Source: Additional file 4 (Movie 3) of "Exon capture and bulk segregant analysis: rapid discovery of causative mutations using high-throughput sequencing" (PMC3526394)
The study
The authors combine exon capture sequencing with bulk segregant analysis to look for the genes mutated in two recessive Xenopus tropicalis mutants, ruby and grinch, both first noticed because the tadpoles develop edema. Candidate genes are then tested in embryos.

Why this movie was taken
It is part of a test of a candidate gene for grinch. A grinch mutant was injected with wild-type ccdc40 mRNA plus GFP mRNA as tracer into one cell at the two-cell stage, so that one side receives the mRNA; here it is the left side. The other side serves as an internal comparison. Red 5 µm polystyrene beads, released dorsally, show fluid movement over the skin. The embryo sits in a well cut in agarose, dorsal view, anterior to the right, so its left side should be towards the top (inferred). The small inset at lower left appears to be the GFP tracer image. Stage, frame interval and scale are not stated.

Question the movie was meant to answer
How do the beads move over the epidermis on the injected and uninjected sides?

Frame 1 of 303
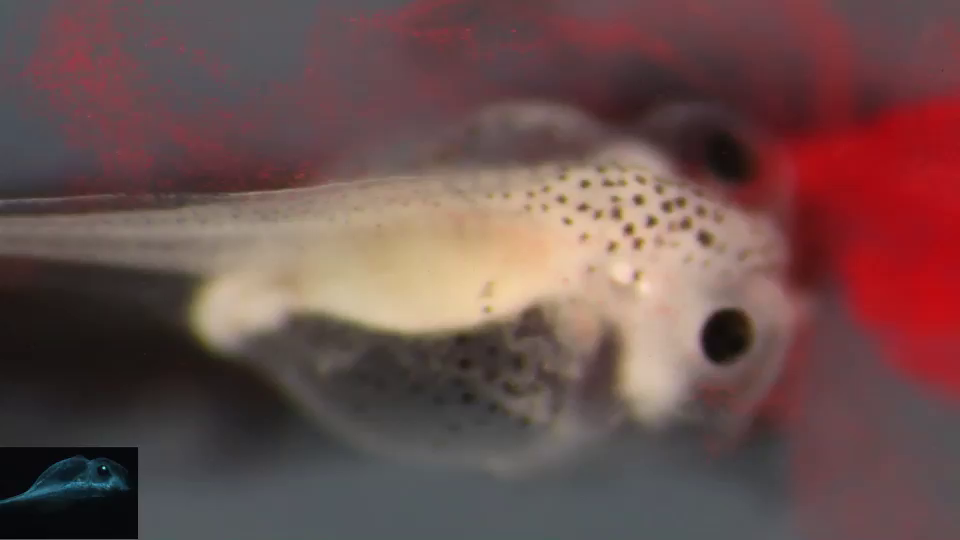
The tadpole's epidermis carries multiciliated cells scattered among its other skin cells. In normal *Xenopus* embryos their cilia beat in a coordinated way and drive water over the skin from head toward tail. Ccdc40 works inside each cilium: in other systems it acts with Ccdc39 as a molecular ruler along the axoneme, positioning inner dynein arms and regulatory complexes. Without it cilia usually still form but beat stiffly or weakly. If grinch is a loss of ccdc40, wild-type mRNA on the left should restore beating there, and the mutant right skin is the control.

The tadpole shows edema, with clear fluid ballooning the body wall beside the yolky gut, most obviously on the right flank, which is tilted into view. The cause is probably poor fluid clearance, since the pronephros also depends on motile cilia, but this movie does not test that. The GFP inset appears to mark one side, consistent with a left-sided injection.

Beads lie in a dense cloud ahead of the snout, and sparser ones already line the left side back toward the tail, while the right flank is almost free of them. That fits flow on the rescued side, but uneven release could give the same pattern; one frame shows no motion.

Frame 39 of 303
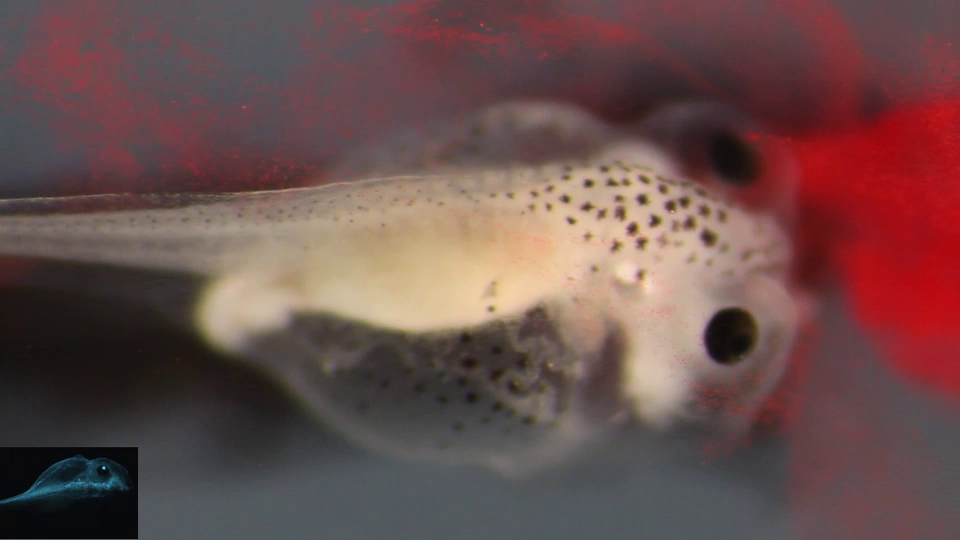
The skin on the injected left side now appears to be driving flow. A thin thread of beads leaves the dense cloud ahead of the snout, and its tip advances steadily tailward to the front of the left eye. The bead patches already beside the left trunk move the same way throughout, at roughly a quarter to a third of the thread's rate, covering about half an eye's width. Flow therefore already runs along much of the left side. That is the head-to-tail direction normal ciliated epidermis produces in *X. tropicalis* (PMC9988884), so it fits multiciliated cells beating again with Ccdc40 made from the injected mRNA. The water in front of the head is probably drawn in to replace what those cells push backward.

On the uninjected right side, beads below the eye stay largely where they were, and no comparable stream forms along the flank. More specks and sharper melanophores on the head at the end come from a focus shift, not bead arrival or pigment dispersal.

This left-right difference strengthens the flow reading over uneven release alone, but residual currents from bead delivery could still contribute, and the cilia themselves are not resolved.

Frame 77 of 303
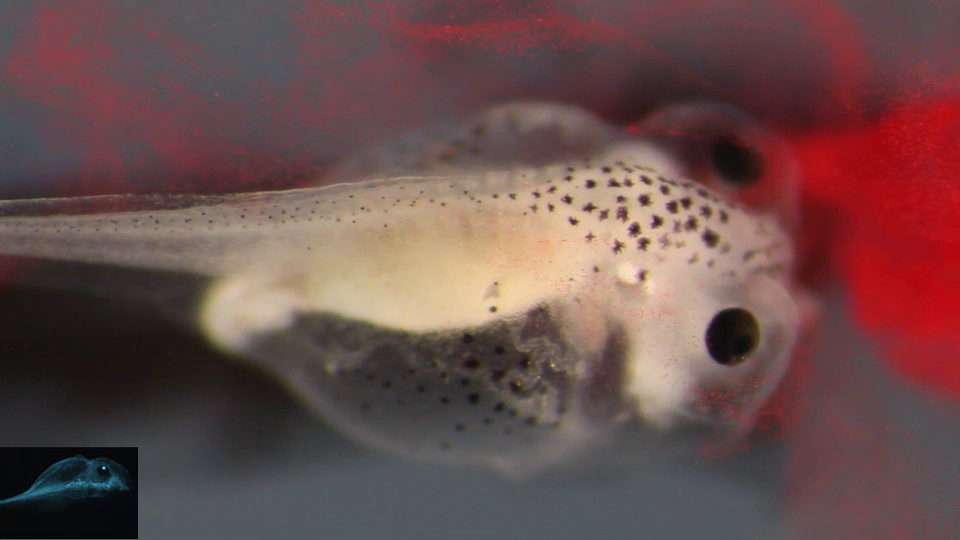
The left skin keeps pulling water backward at an even pace. The bead thread, which had just reached the front of the left eye, now crosses the eye and extends behind it toward the trunk, its tip advancing by nearly equal steps, about one eye's width every 16 or 17 frames. A leftover push from bead delivery should fade quickly in water at this scale, so a steady advance favors a continuing drive, such as beating multiciliated cells supplied with Ccdc40 from the injected mRNA. A slow background current is not excluded.

The thread stays narrow, as expected where viscosity dominates and water slides along in smooth layers with little mixing. Beads beside the left trunk and tail also keep moving tailward, at about a quarter of the thread's rate. Those nearest the tail outline go no faster than those farther out, so distance from the skin alone does not explain their slowness; cilia may drive water less strongly back there, or these beads may lie at another depth.

On the uninjected right side, beads below the eye remain almost in place and none stream onto the swollen flank, consistent with mutant cilia that move little water.

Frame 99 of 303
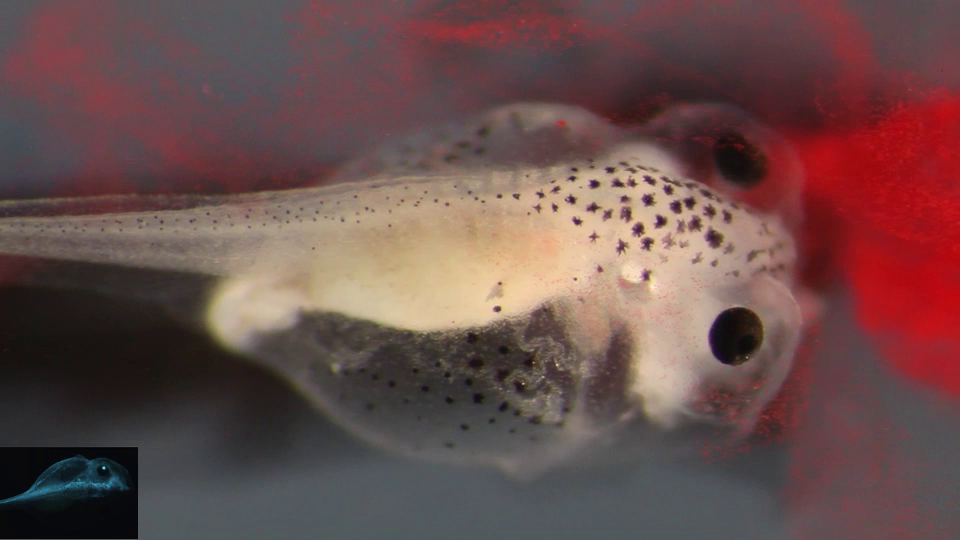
The injected left skin is still driving water tailward, now over the swollen left flank. A small bead clump at the front of the thread, just behind the left eye at the last note, has travelled onto the front of that flank without pausing, perhaps speeding up slightly.

Its path is informative: it bends inward at the dip between head and flank, then outward as it reaches the bulge. Flow that follows the body's outline suggests water moving close over the skin, as expected if multiciliated cells there drive it. A passive current deflected around the body would also curve, so this supports rescue by injected ccdc40 without proving it.

Beads farther from the left trunk keep moving tailward too, at about a quarter of the clump's rate, and many of those behind the bulge now drift inward toward the trunk. The moving water thus extends well away from the skin and begins to close in behind the swelling. On the uninjected right side, beads below the eye stay almost put and none stream along the flank, still consistent with ineffective mutant cilia.

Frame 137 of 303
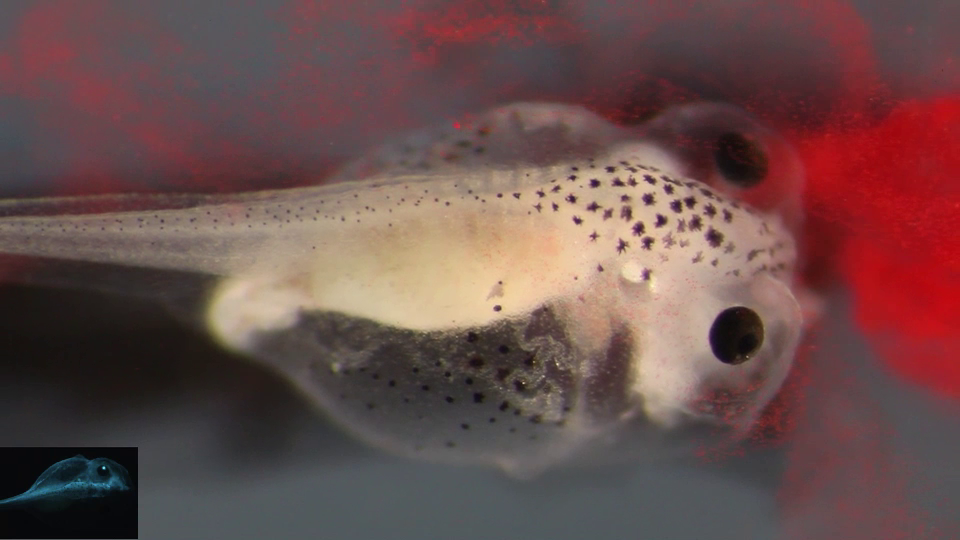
The left epidermis is now carrying beads along most of the swollen flank. The clump that had reached the front of the bulge passes its widest point and ends on the tailward slope, still close to the body outline, though advancing about a fifth more slowly than when it climbed onto the flank. More beads follow it, scattered over the flank and between flank and eye, while others keep streaming across the left eye from the cloud ahead of the snout. Transport has therefore become a continuing supply rather than the passage of one clump.

That persistence fits many multiciliated cells along the injected side, each passing water to the next, probably with dynein arms properly placed by Ccdc40 made from the mRNA. The stretched, edematous skin evidently does not block this flow. Beads farther out also move tailward, more slowly, and those behind the bulge curve in toward the trunk, so outer water is being drawn back toward the body there.

On the uninjected right side, beads stay gathered below the eye and the flank remains essentially bare. The contrast further supports rescue, although cilia are unresolved and bead supply differs between sides.

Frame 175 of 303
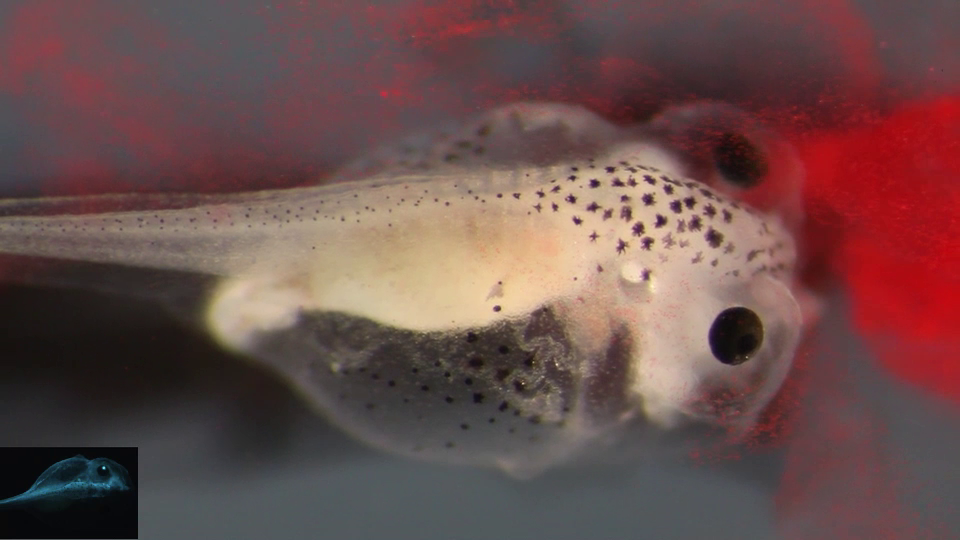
The injected left skin is still drawing water tailward, and its supply from the head is growing: beads now cross the left eye in greater numbers and over a broader band, rather than as a thin thread. Continued recruitment from the cloud ahead of the snout fits multiciliated cells that keep beating, probably with Ccdc40 made from the injected mRNA.

The leading clump, last seen on the tailward slope of the flank, keeps moving tailward but swings outward, away from the body, and slows by about a fifth. Beads farther out do the opposite: behind the bulge they curve in toward the trunk, so the two streams converge there. Water leaving the flank may carry on past the curve of the body while outer water is drawn in to replace it; a difference in bead depth could also separate the two paths.

Beads on the uninjected right side stay below the eye and the flank remains bare. The plume in the water ahead of that side shifts only slightly tailward. Beads being nearby but not carried back makes uneven supply a somewhat weaker explanation for the contrast.

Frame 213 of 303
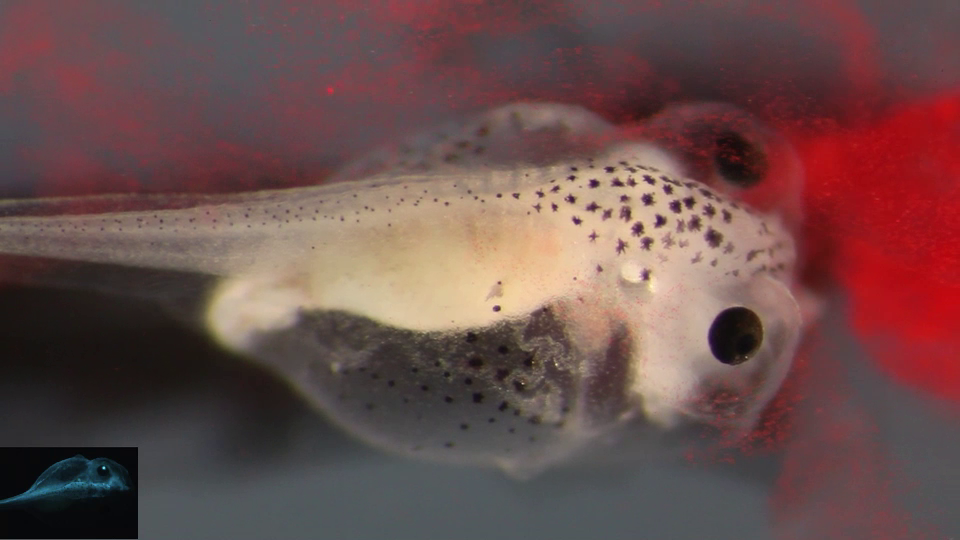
The injected left skin is now sustaining a broad stream rather than building a new one. Beads keep crossing the left eye in a wide band, gather in the dip behind it and spread along the swollen flank. A supply this persistent, long after the beads were released, fits multiciliated cells that keep beating, probably with Ccdc40 translated from the injected mRNA.

The bright clump that swung outward behind the flank keeps heading tailward, now roughly parallel to the trunk and at some distance from it. It has slowed by about a third, while beads over the eye keep their pace, so it is leaving the fast stream rather than reporting weaker beating. Beads over the flank also outpace those farther out, as expected if cilia drive water most strongly next to the skin and viscous drag passes on less of that motion. A difference in bead depth could contribute.

On the uninjected right side, beads still linger below the eye and no stream forms over the flank, despite the nearby supply. This remains consistent with ineffective mutant cilia, although ciliary beating itself is not resolved.

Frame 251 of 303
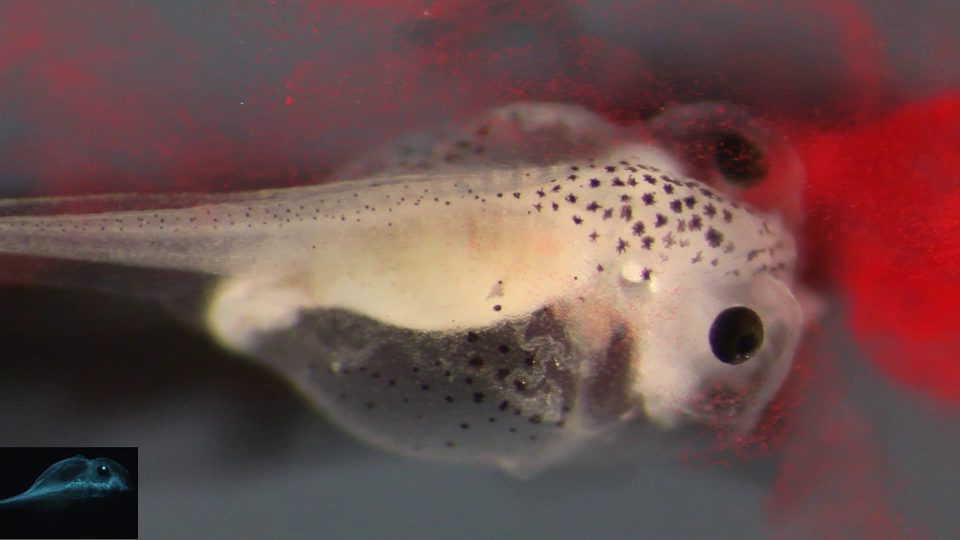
The injected left skin keeps moving water tailward at a near-steady state. Beads still pass over the left eye, through the dip behind it and along the swollen flank, although the stream looks slightly sparser beside the head. Because transport continues, this more likely reflects fewer beads reaching the skin from the cloud than failing cilia.

The bright clump beyond the flank continues tailward without stopping and now edges slightly back toward the trunk. Its outward swing was therefore probably a detour around the bulge, with streamlines closing in again behind it, rather than an escape from the flow.

On the uninjected right side, the beads below the eye spread backward only marginally, and none stream over the flank. Residual beating or slow drift could explain that small creep. The lasting asymmetry still fits multiciliated cells regaining effective beating with Ccdc40 from the injected mRNA, but the evidence is transport, not the cilia themselves.

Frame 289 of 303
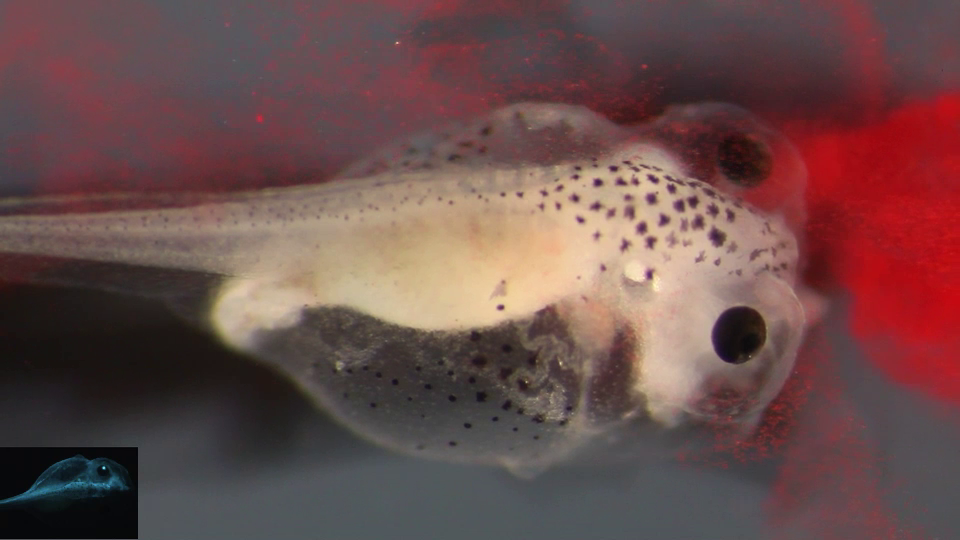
The injected left skin is still moving water tailward, and the bright bead clump has joined the inward flow that other beads behind the edematous bulge already follow. It advances tailward in small steps, somewhat shorter than before, while drifting inward toward the back of the trunk more strongly. This supports the earlier reading of its outward swing as a detour around the flank. At this scale viscosity dominates, so the clump cannot be coasting. Something must still push the water, most likely multiciliated cells beating with Ccdc40 from the injected mRNA, although a weak background current could contribute.

Beads continue to pass over the left eye and into the dip behind it without slowing. They look fainter on the head partly because focus has shifted, so this is not evidence of failing cilia.

On the uninjected right side, beads remain below the eye and the flank stays nearly bare, as expected if mutant cilia move little water. The lasting asymmetry supports ccdc40 as the grinch gene, but one embryo with uneven bead supply cannot settle it.

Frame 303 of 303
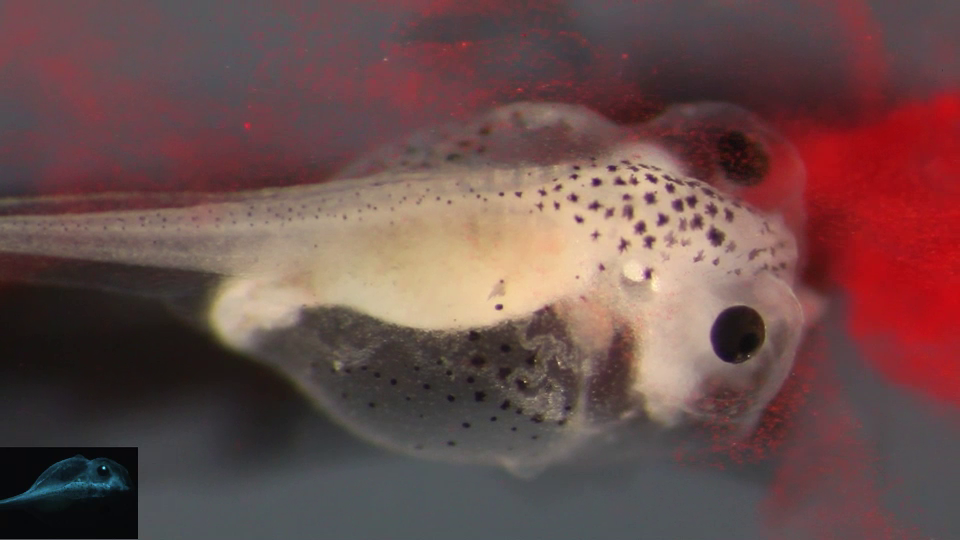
The injected left skin is still moving water tailward as the recording ends, with no sign of stalling. The bright clump behind the flank takes another small step tailward and inward, and a second bright speck farther out beside the flank moves inward even more steeply. A third, near the dip behind the eye, heads tailward and slightly outward. Water therefore probably parts around the front of the bulge and is drawn back in behind it, reaching well away from the skin. Multiciliated cells supplied with Ccdc40 could produce this by dragging water along the body, although circulation within the agarose well may add to it.

Beads over the left eye look crisper mainly because focus changes, so supply has not clearly risen. On the uninjected right side, beads stay below the eye and the flank remains bare.

Overall, the sustained one-sided transport fits rescue of ciliary motility by ccdc40. The study's companion movies strengthen this: wild-type skin carries beads tailward on both sides, beads ahead of an uninjected grinch mutant hardly move, and a mutant injected on the right streams mainly on the right. A GFP-only injection and direct imaging of beating would still be needed.

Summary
In normal *Xenopus* embryos, multiciliated epidermal cells beat together and sweep water from head to tail (PMC9988884). Ccdc40, known from other systems, positions dynein arms and regulatory complexes along the axoneme, so its loss leaves cilia that beat stiffly and ineffectively (PMC11274998). Here, one side of an edematous grinch mutant received wild-type ccdc40 mRNA.

From frames 1 to 39, a bead thread left the cloud ahead of the snout and reached the front of the left eye. It crossed the eye by frame 77 and reached the front of the left flank by 99. The leading clump passed the flank's widest point by 137 and swung outward by 175. It then continued tailward and drifted back toward the trunk from about 251 to 303, ending at under a third of its peak speed. Meanwhile, beads kept crossing the left eye in a broader stream at a nearly constant pace, about one eye's width every 16 to 20 frames. On the right, the front of the beads below the eye shifted only about half an eye's width in the whole movie, and the flank stayed nearly bare.

The sustained left-sided transport is probably driven by rescued cilia, although their beating was not resolved. Frame interval is unknown, so absolute speeds cannot be given.

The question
On the injected left side, beads move steadily from head to tail, over the eye and along the flank. On the uninjected right side, they stay mostly below the eye and form no stream over the flank, creeping backward more than ten times more slowly. The movie clearly shows this asymmetry: frames 39 to 137 show the left stream developing, and frames 175 to 303 show it persisting while the right flank stays bare.

By itself it only partly shows that ccdc40 rescues the mutant. Bead supply differs between sides, the right flank is tilted into view, and currents in the well may contribute. The study's companion movies help: wild-type skin carries beads tailward on both sides, beads ahead of an uninjected mutant hardly move, and a mutant injected on the right streams mainly on the right. None of the four movies is a GFP-only control, and each shows one embryo.

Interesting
1. Edema persists on the injected side, where the left flank remains swollen while skin flow is active. Rescued epidermis may not restore kidney drainage, the mRNA may miss pronephric cells, or fluid may be shared across the body cavity. The persistence is clear; the cause is a guess. In frogs lacking another cilia gene, edema was likewise attributed only tentatively to kidney cilia, with heart or lymph defects as alternatives (PMC6168554). Targeting mRNA to pronephric precursors and imaging nephrostome cilia would test it.

2. The flow reaches well beyond the skin. Outer beads already move tailward in the first frames, and behind the bulge they turn inward by about frames 77 to 99, well before the clump itself closes in. While the clump swings outward (137 to 175), outer beads curve in to meet it. Body shape may therefore redirect cilia-driven flow. I am confident in these paths in the image plane, less so in their cause, since bead depth is unknown. Three-dimensional tracking, with and without cilia immobilized, would help.

3. Beads below the right eye creep back slowly through most of the movie, and the bead plume beside that side of the head also shifts tailward, by a little over half an eye's width. Flow drawn by the left side, residual beating or drift could explain this. The cloud ahead of the uninjected mutant in the companion movie shows no such creep, which slightly favors the first. Confidence is low. High-speed imaging of right-side cilia and bead tracking in more uninjected mutants would separate these.

